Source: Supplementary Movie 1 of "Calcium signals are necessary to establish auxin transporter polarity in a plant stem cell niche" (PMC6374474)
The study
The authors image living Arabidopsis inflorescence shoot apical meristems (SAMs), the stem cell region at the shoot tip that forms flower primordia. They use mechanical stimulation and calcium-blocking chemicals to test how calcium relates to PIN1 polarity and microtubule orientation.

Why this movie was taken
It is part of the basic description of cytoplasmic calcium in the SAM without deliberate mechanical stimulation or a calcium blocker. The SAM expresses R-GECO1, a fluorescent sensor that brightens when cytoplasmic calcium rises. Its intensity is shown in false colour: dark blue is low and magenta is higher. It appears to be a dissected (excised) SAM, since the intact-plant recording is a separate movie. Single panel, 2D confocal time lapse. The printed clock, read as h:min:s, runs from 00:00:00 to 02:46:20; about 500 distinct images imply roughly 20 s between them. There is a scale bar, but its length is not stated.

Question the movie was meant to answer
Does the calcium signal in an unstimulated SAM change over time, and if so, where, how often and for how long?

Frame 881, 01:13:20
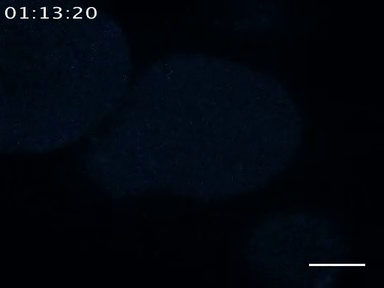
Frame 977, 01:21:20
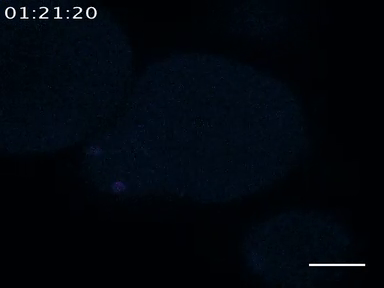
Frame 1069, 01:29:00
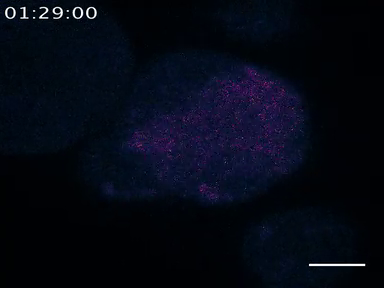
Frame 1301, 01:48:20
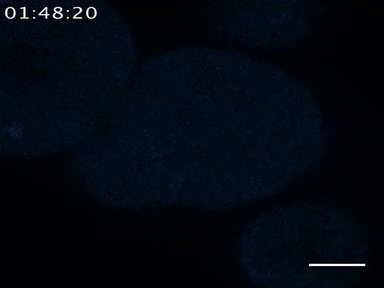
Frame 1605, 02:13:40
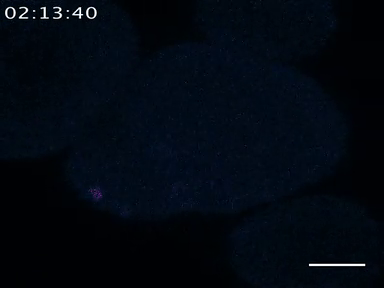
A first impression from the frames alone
The wave stalls at the organ boundary, where a narrow strip of dome cells stays raised before the bulge fires. Seen: at 1:30:20 and 1:54:00 an arc of dome cells next to the bulge remains raised while the dome interior has dimmed and the bulge is still low; the bulge fires three to four minutes after the neighbouring dome, whereas the front had lit most of the dome in about 80 s in wave four. Established: organ-boundary cells grow slowly and carry strong directional stress. Inference: there are two separable effects, a delay in transmission and a longer calcium rise in the strip itself. Calcium prolonged at the boundary in each cycle could give those cells a different calcium dose from the rest of the dome, which is interesting for PIN1 and microtubules there.

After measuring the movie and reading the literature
Calcium wave pauses at the flower-bud boundary
In the last four of seven slow calcium waves in this plant shoot tip, the wave paused for about two to four minutes beside a young bud, after lighting a narrow band of cells at the boundary; the band is lit late, but not reliably for longer.

In an unstimulated Arabidopsis shoot tip, calcium rises in slow recurrent waves. The first reader saw the wave stop where the dome meets a young bulge, leaving a strip of dome cells raised before the bulge responded. The pixels bear this out: in wave 5 the strip narrows to a bright line between a dim dome and a dark bulge, which lights minutes later.

What cannot be tested here comes first. There is no depth information, ratiometric sensor, cell outline, boundary marker or perturbation of cell coupling, so the cause and the calcium dose stay open.

The pause is measurable in four of seven waves. From strip to bulge, half-rise took 2.9, 4.1 and 2.0 min in waves 4-6 and at least 2.7 min in wave 7. Along the boundary, 17 of 18 segments show a longer step from strip to bulge than from dome to strip, and arrival time changes more steeply there than across 99% of the dome. Waves 1-3 speak against a fixed barrier: wave 1 hardly pauses, and waves 2 and 3 pause 1.3-1.7 min at another position, while the bulge is small and poorly in section.

A second meristem behaves similarly. In six late waves of Movie 2 the bulge fired about two minutes late three times and hardly responded three times, although sampling was only every 42 s. Four other movies could not test it.

The proposed second effect, a longer rise in the strip, is not supported: the strip was longer than dome in two of nine waves and shorter or equal in seven. In wave 4 its long signal is two pulses. Mostly the strip stays bright because it starts late. Integrated signal was 13-16% above adjacent dome in Movie 1, but the free margin nearly matched it in wave 6. A larger fractional rise was consistent only in Movie 2.

Oblique sectioning would need a hidden detour over half the dome's width, unlikely but not excluded. An independently phased bulge is also possible: in wave 4 it lights outward from the strip, in wave 5 almost at once.

The paper averages over the meristem (Fig. 3a, Supplementary Figs 5 and 10) and describes no boundary effect; a reviewer noted only that primordia follow the meristem. Seven searches found no such report. Two specimens support a delay; reduced coupling or excitability as its cause is inference.

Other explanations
1. Oblique sectioning of the crease, about 20% for the delay, more for strip brightness. For: one 2D plane, saddle shape, and the step is weak or elsewhere when the bulge is less in section. Against: tissue is continuous in plane with no dip in baseline, and at wave 5's own dome speed (about 34 px/min) a 3.8 min pause needs a detour of about 130 px, over half the dome's width. No 3D data exclude it.
2. Bulge is a separately phased oscillator, about 30% for at least some waves; compatible with a barrier. For: the bulge lights almost together in waves 5 and 6, and other flowers fire minutes after the dome too. Against: in wave 4 the bulge lights outward from the strip.
3. The strip seems prolonged only because the wave reaches it last: sufficient for wave 5 and Movie 2, 7 of 9 waves; about 65% as the general account.
4. More sensor or denser small cells in the strip: fits its brighter rest level (6-25% in Movie 2; about 7-17% in Movie 1); would not by itself give a larger fractional rise. Not excluded.
5. Blur of two pulses: explains the long low-amplitude FWHM just bulge-side in wave 5, not the bright core.
6. Splices or focus jumps near frames 317 and 597: outside waves 4-7.

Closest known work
Nearest opened: PMC6374474 (source, opened). Same: spontaneous waves spreading slowly over the SAM, in these movies. Left as new: timing across the dome/bulge line (pause in 4 of 7 and 6 of 6 late waves, two SAMs). PMC4666715 (opened only for search terms, which returned the abstract): same saddle-shaped boundary, marked by curvature and mechanical response of STM; no calcium passage returned. PMC8358407 (opened at passages): plasmodesmata counts between shoot-apex cell layers in other species; not the dome/primordium line, not calcium. PMC4577084 and PMC7210756 (abstracts only): boundary gene control in flowers; symplasmic isolation in embryogenesis; neither reports calcium in what was shown. From memory, unchecked: dye-coupling work on symplastic fields in shoot apices. Seven title/abstract searches found no calcium wave delayed at a shoot organ boundary; later or paywalled work may exist.

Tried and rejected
Strip as a starting point: suggested by frames 605-607 of Movie 2, but the measured lead is below the sampling interval and absent in 4 of 6 waves; dropped as a claim. Per-pixel FWHM maps: the long line in wave 5 lies where amplitude is low and two pulses overlap; not used. Large-ROI duration: broadened by a moving front; replaced by small tiles. Movie 2 red channel: non-linear colour table; redone with summed brightness. Mixture model: rejects pure blur, cannot prove a special strip. Movie 4's bright band: calcium, sensor level and depth not separable. Waves 1-3: no consistent long pause. No speeds in micrometres because Movie 1's scale-bar length is unstated.

